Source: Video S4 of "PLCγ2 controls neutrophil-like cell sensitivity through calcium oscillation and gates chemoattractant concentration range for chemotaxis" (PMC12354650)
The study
The authors use neutrophil-like differentiated human HL60 cells, either control (CTL) or with stable knockdown of the phospholipase PLCγ2 (plcg2kd), and test what PLCγ2 does in calcium signalling, Ras signalling and responses to chemoattractants.

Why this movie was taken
It follows CAPRI, a Ras-inactivating protein with a calcium-binding C2 domain, in live cells on fibronectin-coated glass by confocal microscopy. Top row, CTL; bottom row, plcg2kd. Green is CAPRI-GFP. Red is a dye mixed with the stimulus (Alexa 633 in the paper, Alexa 594 in the supplement); it shows when fMLP arrives, not a cell structure. Grey is transmitted light. Top panels, left to right: green, red, grey, merge; bottom panels: green, grey, red, merge. fMLP, 10 nM final, is added at about the start. The clock runs from 0 to 60 s over 31 frames, about 2 s apart; the bottom row is blank in the last frame. Printed scale bars 10 µm, drawn at different lengths in the two rows. The 10 nM dose is taken from the file number; it is not printed.

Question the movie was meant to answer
Where is CAPRI-GFP in each cell before and after fMLP, does its distribution change, and do the two cells differ?

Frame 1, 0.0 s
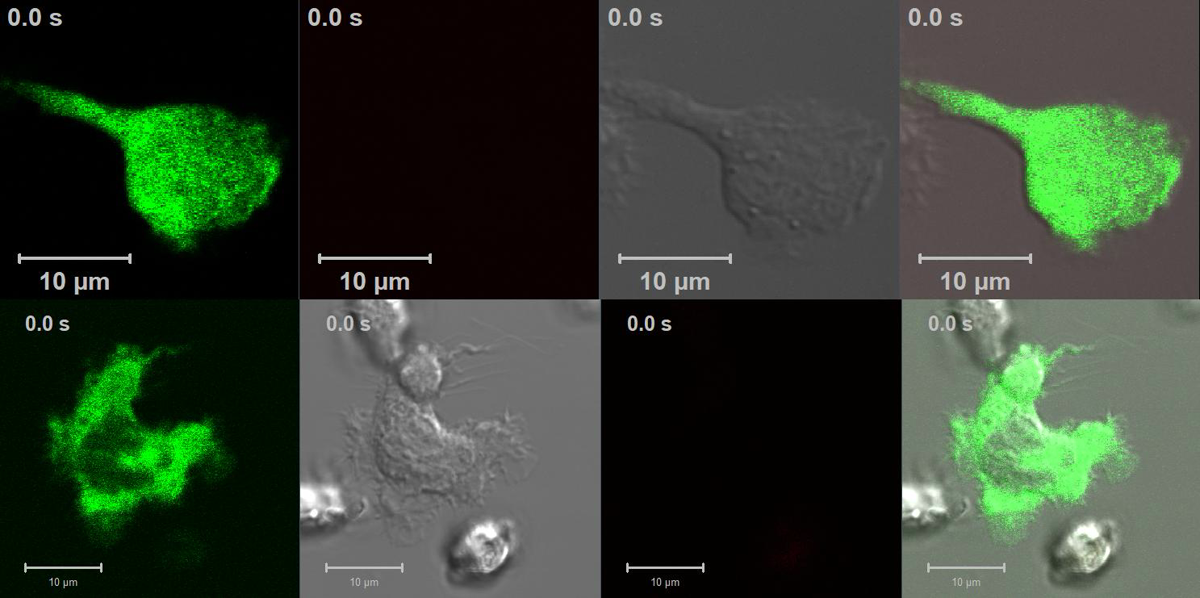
These are neutrophil-like cells just before they sense a bacterial-type peptide. fMLP binds its Gi-coupled receptor, which activates Ras and phospholipase C. PLC cleaves PIP2 into IP3 and diacylglycerol, and IP3 releases stored calcium. In other work, calcium binding to CAPRI's C2 domains brings this RasGAP from cytosol to plasma membrane, where it switches Ras off and helps the response adapt. The experiment asks whether that recruitment needs PLCγ2, since neutrophils also have PLCβ isoforms that could supply calcium.

Both cells appear unstimulated, with essentially no tracer dye around them. The CTL cell is already polarised, with a broad body and a long, thin tail probably still attached to fibronectin. CAPRI fills its body and tail as a grainy, mostly cytosolic pool; the brighter stretches near the broad edge do not form a continuous membrane rim, and could reflect ruffles or local thickness. The plcg2kd cell is spread into irregular lobes with thin, ruffled margins. Its CAPRI is also mainly cytoplasmic, dense in the thicker lobes, faint in the fringes and reduced in a central region that is probably the nucleus. The cells differ in shape, so each is best compared with its own starting state.

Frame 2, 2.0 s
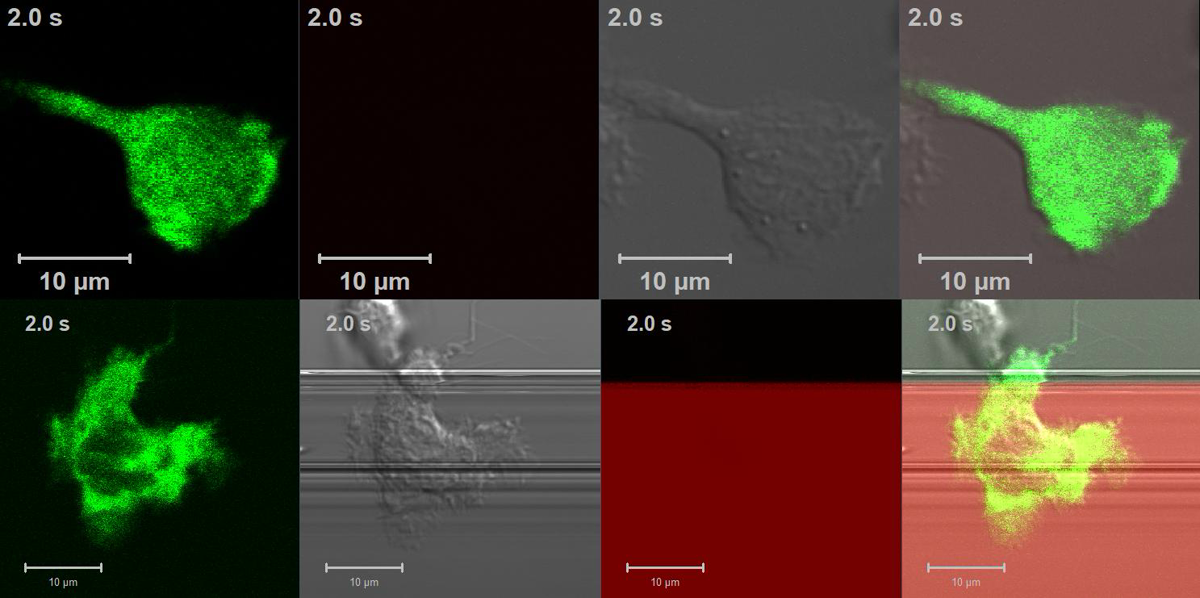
The plcg2kd cell is just meeting fMLP, while the CTL cell is still unstimulated. Tracer dye floods the knockdown field partway through the scan, so its sharp edge marks the moment of arrival, not a gradient across the cell. The fine thread at the cell's upper end has swung to a new angle, probably pushed by the added fluid. Receptors may already be binding peptide, but this cell has had at most about two seconds of exposure, and CAPRI remains cytoplasmic with no membrane rim.

No dye has reached the CTL cell, yet its CAPRI is already shifting. Signal in the lower corner and along the upper broad edge rises by about a quarter while the body interior dims by about an eighth. Without tracer this is best read as spontaneous ruffling or cytoplasmic flow in a polarised cell, so some edge enrichment comes before the stimulus. Because the two cells receive stimulus at different clock times, their responses should be timed from each cell's own dye arrival.

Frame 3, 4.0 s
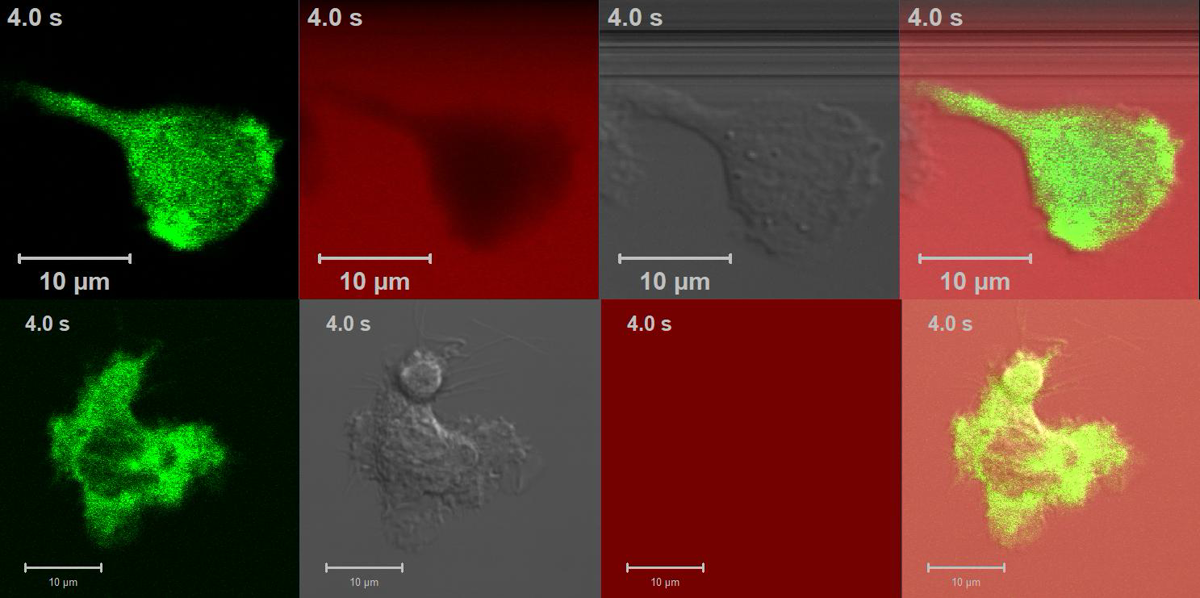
The CTL cell now meets fMLP: tracer dye surrounds it but is largely kept out, so the body and tail stand out as a dark shadow in the medium. Disturbance early in the scan suggests fluid arrived during this frame, giving receptors at most about two seconds to act. CAPRI still fills the cytoplasm and tail. Its signal continues to build in the lower corner, but that rise began before the dye and no continuous membrane rim has formed, so stimulated recruitment is not yet evident.

The plcg2kd cell has had roughly two seconds more exposure, and its CAPRI also remains cytoplasmic. A small CAPRI-poor hole is clearer in one lobe, possibly a vacuole or a gap between folds. The loose cells around it have been washed away, including one that lay beside its upper end, which shows how strongly the addition stirred the fluid. The rounded body on its upper lobe and the fine fibres beside it were there before and stayed, so they are attached. Receptor signalling may have begun in both cells, but CAPRI does not yet report it.

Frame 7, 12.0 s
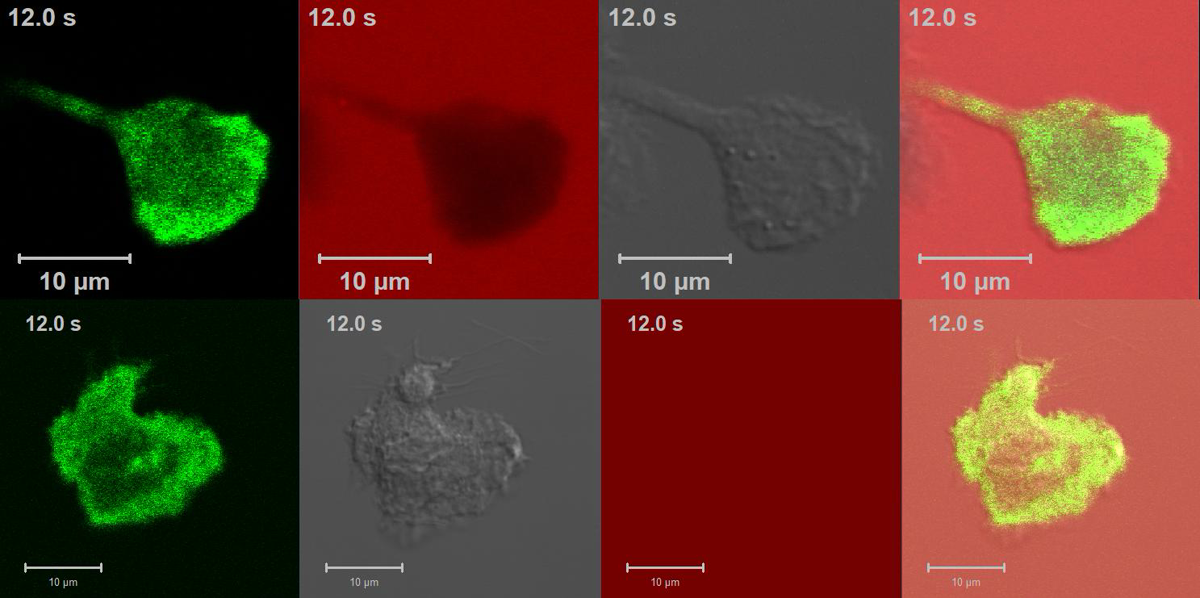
The CTL cell now moves CAPRI toward its membrane, fast and on one side. Within about 2-4 s of dye arrival, CAPRI forms a nearly continuous band along the broad edge opposite the tail, joining two patches that were already brightening. The outer micrometre or so brightens by about a third while the interior dims by about a quarter, more than the cell's overall signal loss. These opposing changes favour translocation, probably because IP3-released calcium engages the C2 domains. The band is sharpest around 8 s; by 12 s it is wider and more diffuse, so release may be starting. The tail dims too, but its dye shadow weakens with it, so it may simply be thinning or leaving focus.

The plcg2kd cell changes shape without enlarging: it fills the notch between its lobes and becomes more compact, probably through actin, while the rounded body on its upper lobe sinks and fades. This fits working receptors, though the added fluid also disturbed it. CAPRI brightens in a broad outer zone as thin margins fill with cytoplasm, and the centre dims by about a quarter. This is an outward shift without a thin membrane band, so weak recruitment cannot be excluded.

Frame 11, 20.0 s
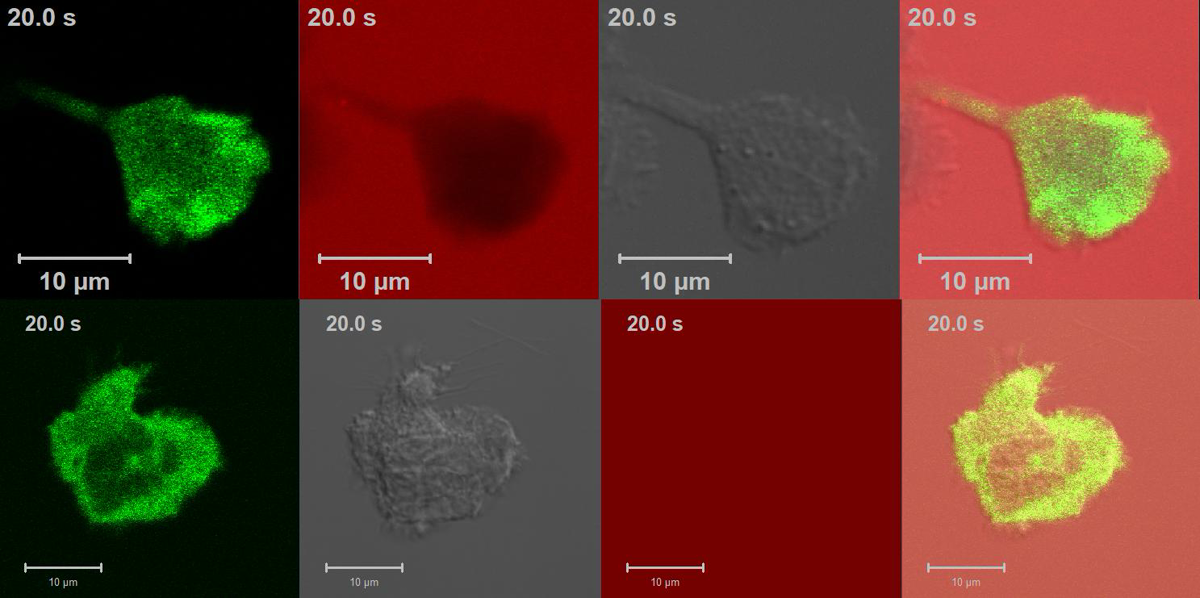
The CTL cell is losing its continuous CAPRI band while its leading side starts to ruffle. Between about 10 and 16 s after dye arrival, the band loosens into broad patches: one in the upper front, one in the lower front, and a weaker one at the lower rear corner, with gaps between them. The once-smooth edge becomes notched and lobed, probably through local actin-driven protrusion. Falling calcium could be releasing CAPRI, but the interior has not clearly refilled and the tail is still dimming, so some of the change may be redistribution into ruffles or folded membrane rather than full return to cytosol.

The plcg2kd cell barely changes its outline and still forms no thin CAPRI rim about 18 s after its dye arrival. Its CAPRI-poor arc now joins the dim central region, encircling a small bright core. This fits a lobed nucleus wrapped around cytoplasm better than the gap between folds I suggested earlier, though neither is labelled.

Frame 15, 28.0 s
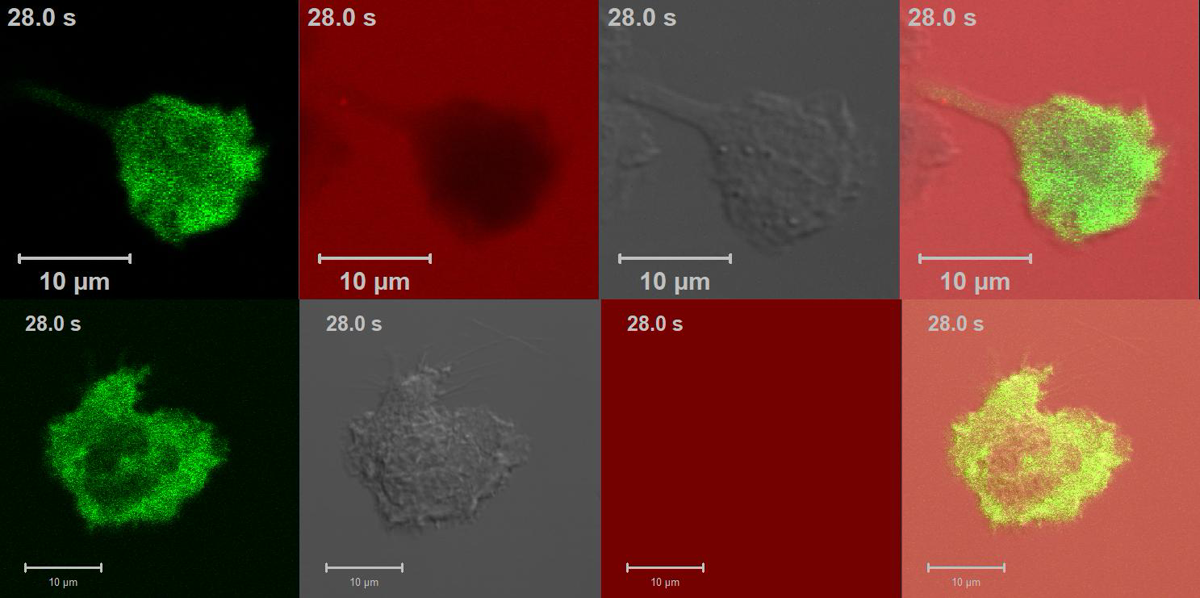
The CTL cell continues to lose its focused CAPRI recruitment while its leading side keeps remodelling. Between about 16 and 24 s after dye arrival, the upper-front and lower-front patches fade and spread until the body is more evenly grainy, with only modest enrichment at the front and a small dim area inside, possibly nucleus. This looks more like CAPRI returning to cytosol than the previous interval did, probably as calcium falls, though calcium is not measured here. Tracer around this cell held steady while the band broke up and starts to fall only now, by about a tenth, so a fading stimulus does not explain the first loss. The front edge becomes pointed and lobed, so membrane remodelling outlasts the sharp recruitment.

The plcg2kd cell ruffles into small projections around its margin, showing continued activity, yet CAPRI still forms no membrane rim after about 26 s. The rounded body on its upper lobe flattens until it no longer stands out. The bright inner core broadens toward one side of the surrounding CAPRI-poor region, probably as the lobed nucleus or cytoplasm shifts.

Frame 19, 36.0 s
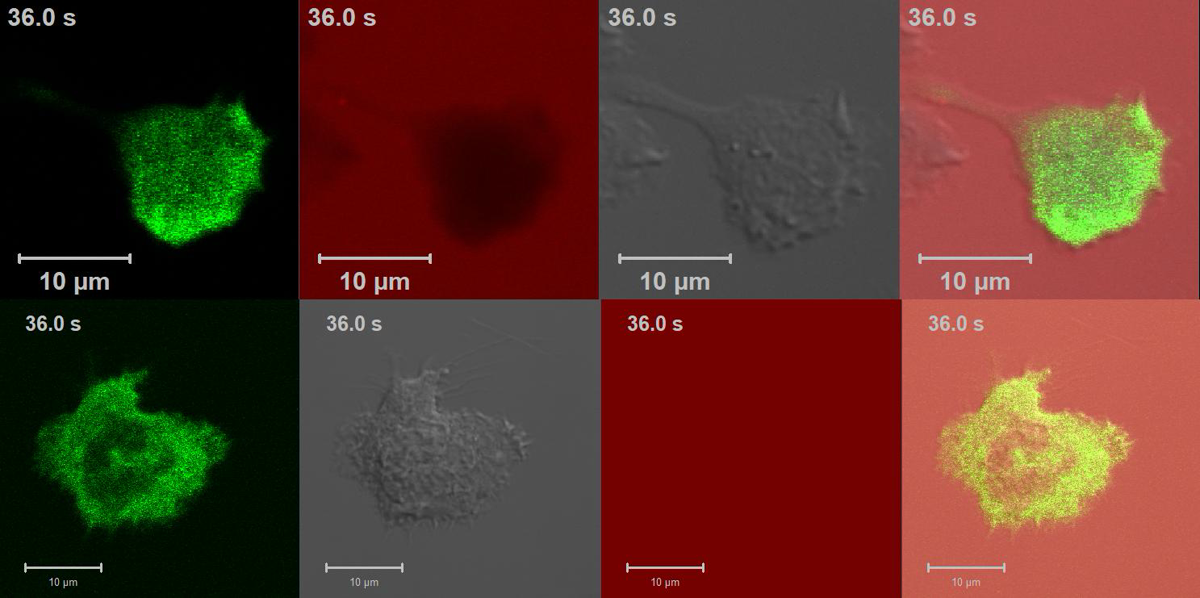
The CTL cell gathers CAPRI again in restricted patches, so the return to cytosol I described was not a simple one-way recovery. Between about 24 and 32 s after dye arrival, CAPRI signal more than doubles at the lower corner and builds in a small, pointed projection at the upper front. These patches are broader and less continuous than the first band, and they grow while tracer keeps falling. They could be a second, local recruitment near active Ras or renewed calcium, or just thicker, folded cytoplasm; the transmitted image also softens, so a focus shift may contribute. The rear of the body draws in by about half a micrometre from the tail, which persists in transmitted light as its CAPRI fades, probably through rear contraction.

The plcg2kd cell extends thin fringes from both side lobes, so its actin machinery probably remains active. CAPRI is fainter in these fringes than in the thick cytoplasm and still forms no membrane rim after about 34 s. The CAPRI-poor ring around its core opens on one side into a horseshoe as the core joins the outer cytoplasm, consistent with a shifting lobed nucleus.

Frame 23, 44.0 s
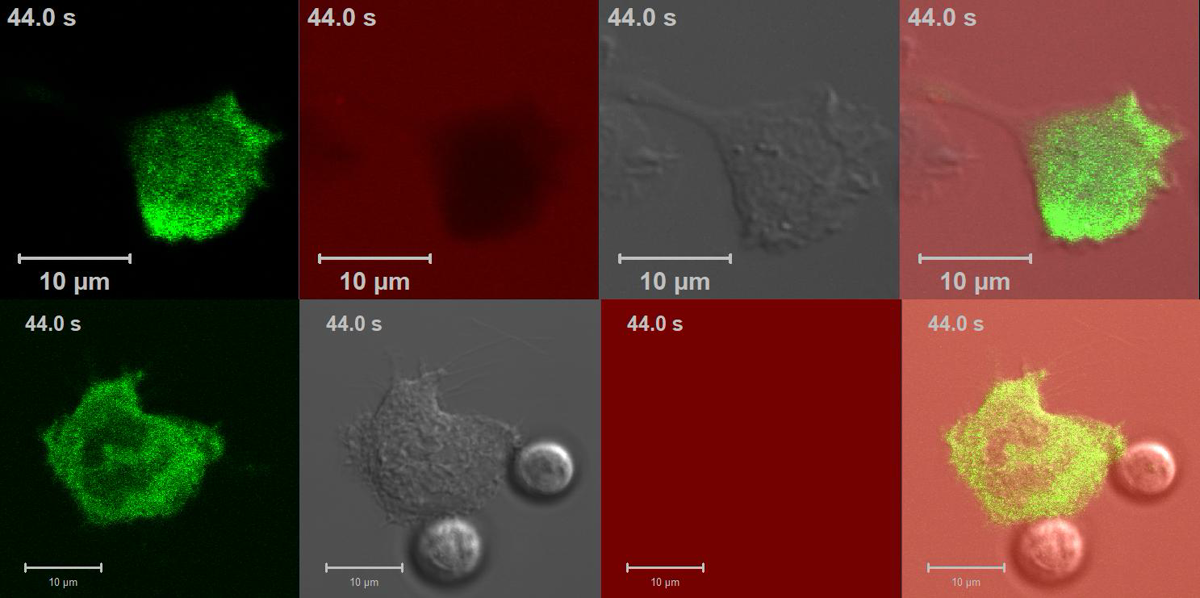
The CTL cell now pulls its rear forward while reshaping its front. Between about 32 and 40 s after dye arrival, the rear margin of the body draws in by about 0.7 µm while the pointed front projections gain only about 0.3 µm, so the body becomes smaller. The tail stays put, so this is not stage drift. Myosin contraction behind and actin protrusion in front probably drive it. CAPRI in the lower rear corner peaks at about 38-42 s, then begins to ease, with a smaller enrichment in the front projections. The persistence of the rear patch argues against brief flicker, but its breadth fits cytoplasm thickened by contraction at least as well as fresh membrane recruitment, so I would not call it a second calcium response.

The plcg2kd cell draws CAPRI-containing cytoplasm in from one side fringe and its footprint begins to shrink, while faint fringe membrane remains in transmitted light. CAPRI still surrounds its dim centre broadly, without a membrane rim, about 42 s after exposure. Two round, apparently loose cells drift in and reach its margin, carrying no detectable CAPRI-GFP; their passage is probably flow, not chemotaxis.

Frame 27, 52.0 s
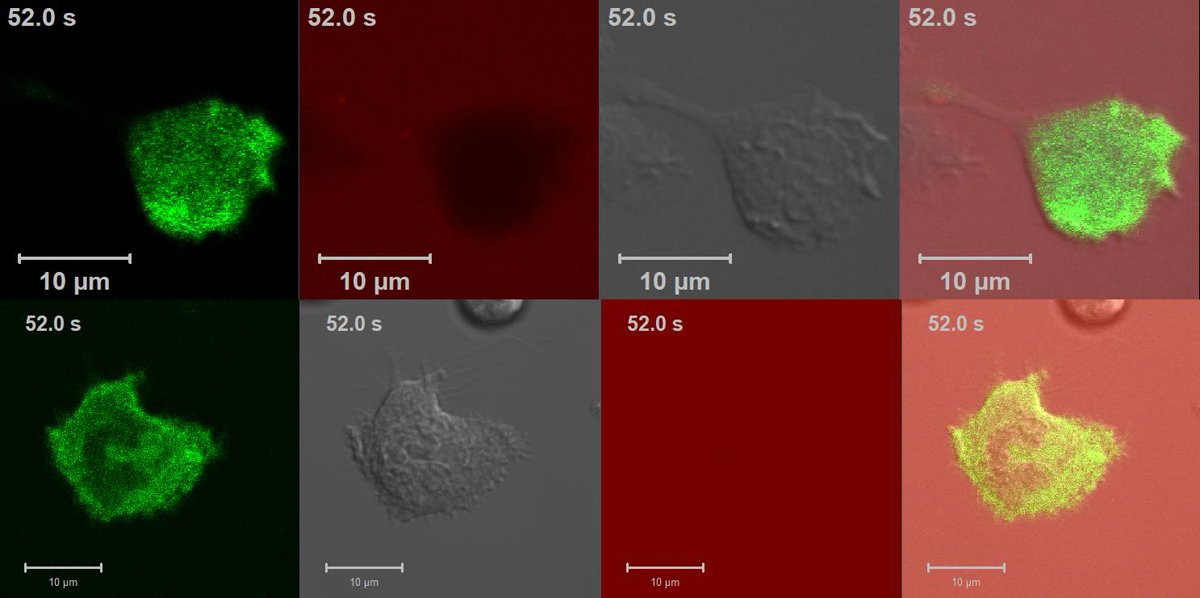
The CTL cell switches its CAPRI enrichment from rear to front as the front advances. Between about 40 and 48 s after dye arrival, the dense patch in the lower rear corner loses more than half its signal stepwise, while the upper-front region gains about half. The front margin pushes out by about 1 µm, mostly after 46 s, as a broad folded lobe replaces the sharp upper-front point; the rear margin holds still. Actin protrusion probably drives this, with cytoplasm relaxing out of the contracted corner and flowing forward. Release from one site and binding at another would look similar. The whole cell also brightens, which points to a change of focus or thickness, so the front gain is not clear recruitment. Neither change resembles the fast, continuous band of the first response.

The plcg2kd cell tapers one side lobe to a point and keeps shrinking, its footprint falling by about 8%. About 50 s after exposure, CAPRI still fills the cytoplasm around its dim centre. One side margin looks slightly brighter than the cytoplasm just inside it, but no continuous rim forms. The two loose cells are swept away, one passing directly over it, which confirms flow, while this cell stays put, evidently adherent.

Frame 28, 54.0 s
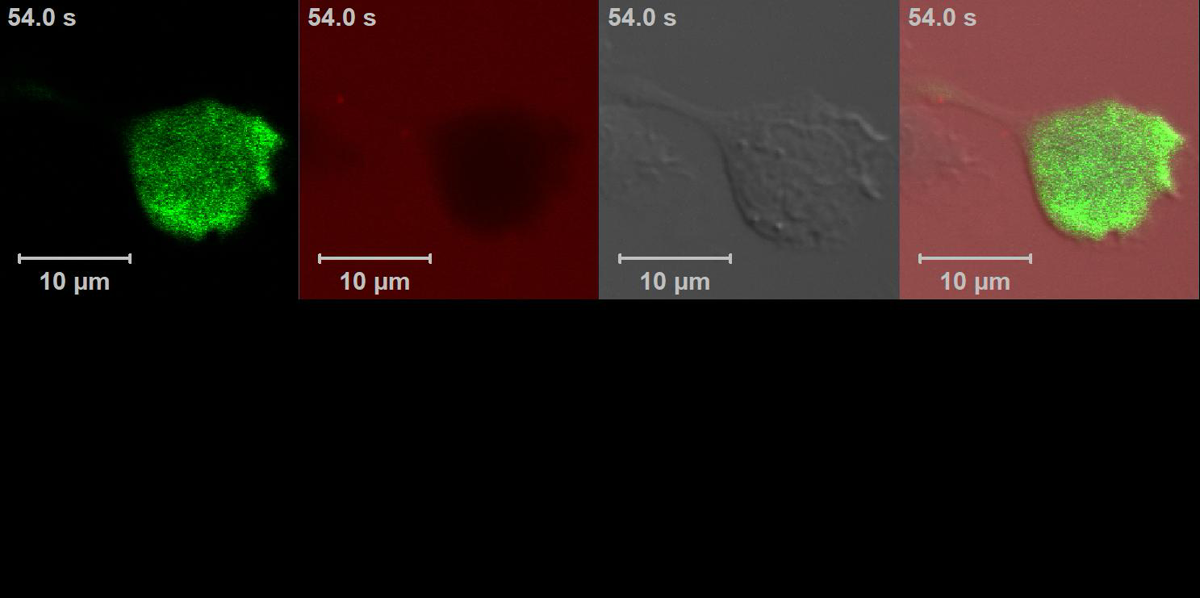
The CTL cell changes little in these two seconds, about 50 s after its dye arrival. CAPRI remains a grainy, broadly cytoplasmic pool, with enrichment in the notched front projections and a fading trace along the lower margin, and no continuous membrane band returns. The lower margin gains a small indentation, consistent with continued ruffling but close to frame-to-frame variation. Tracer has settled at about half its early level, but the first band had broken up before that fall began, so its loss fits adaptation or falling calcium better than loss of stimulus.

The plcg2kd recording has stopped, so its blank panels say nothing about that cell. Through its last image, about 50 s after exposure, it changed shape but never formed a clear CAPRI rim. The contrast fits PLCγ2 being needed for full recruitment. Absent calcium is a weaker explanation: in the same study's 10 nM calcium movie, most knockdown cells also brighten severalfold on stimulation, so a difference in size, site or duration of the signal, or in membrane lipids, is possible. One cell of each type, differing in shape and spreading, cannot decide.

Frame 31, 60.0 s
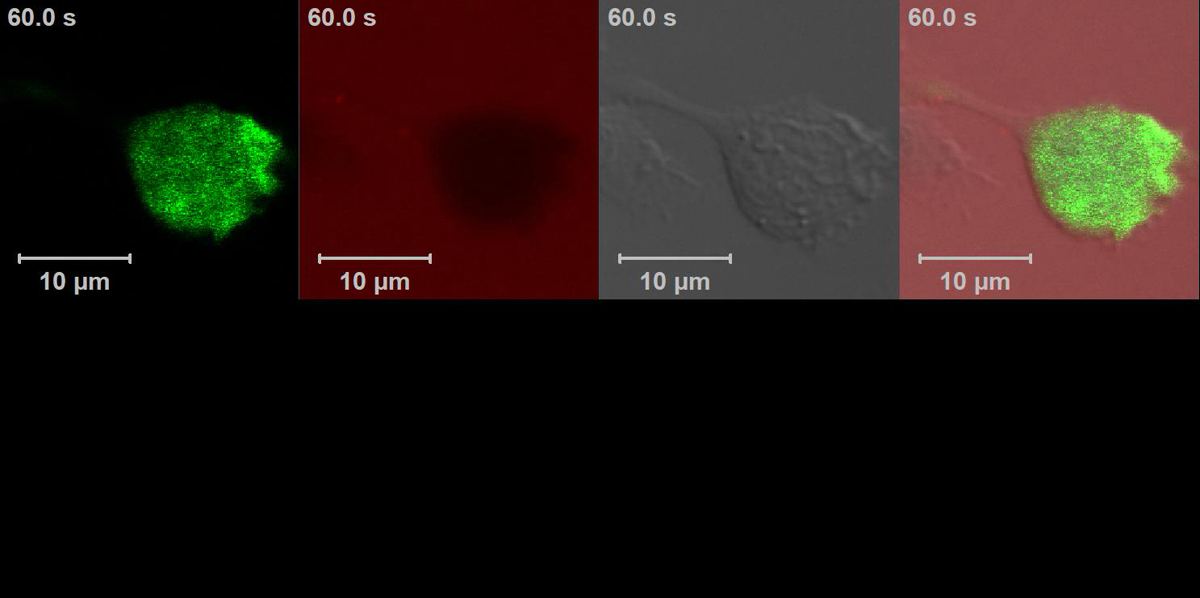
The CTL cell shifts its remaining CAPRI enrichment toward the leading side while the front keeps ruffling. Between about 50 and 56 s after dye arrival, the upper-front patch brightens and broadens stepwise, while the lower and rear margin dims and the rest of the body stays grainy and cytoplasmic. The lower-margin indentation I considered close to frame-to-frame variation gives way to a small pointed projection that persists, so that edge was really remodelling, probably through actin.

The front patch fills the lobe instead of tracing its edge, and transmitted light shows folds there. Cytoplasm packed into a ruffle therefore explains it at least as well as renewed binding near active Ras. By the end, CTL has shown one fast, continuous recruitment, lasting roughly 10 s, followed by slower, shape-linked patches. The plcg2kd cell has no images here, so a late response in it cannot be excluded.

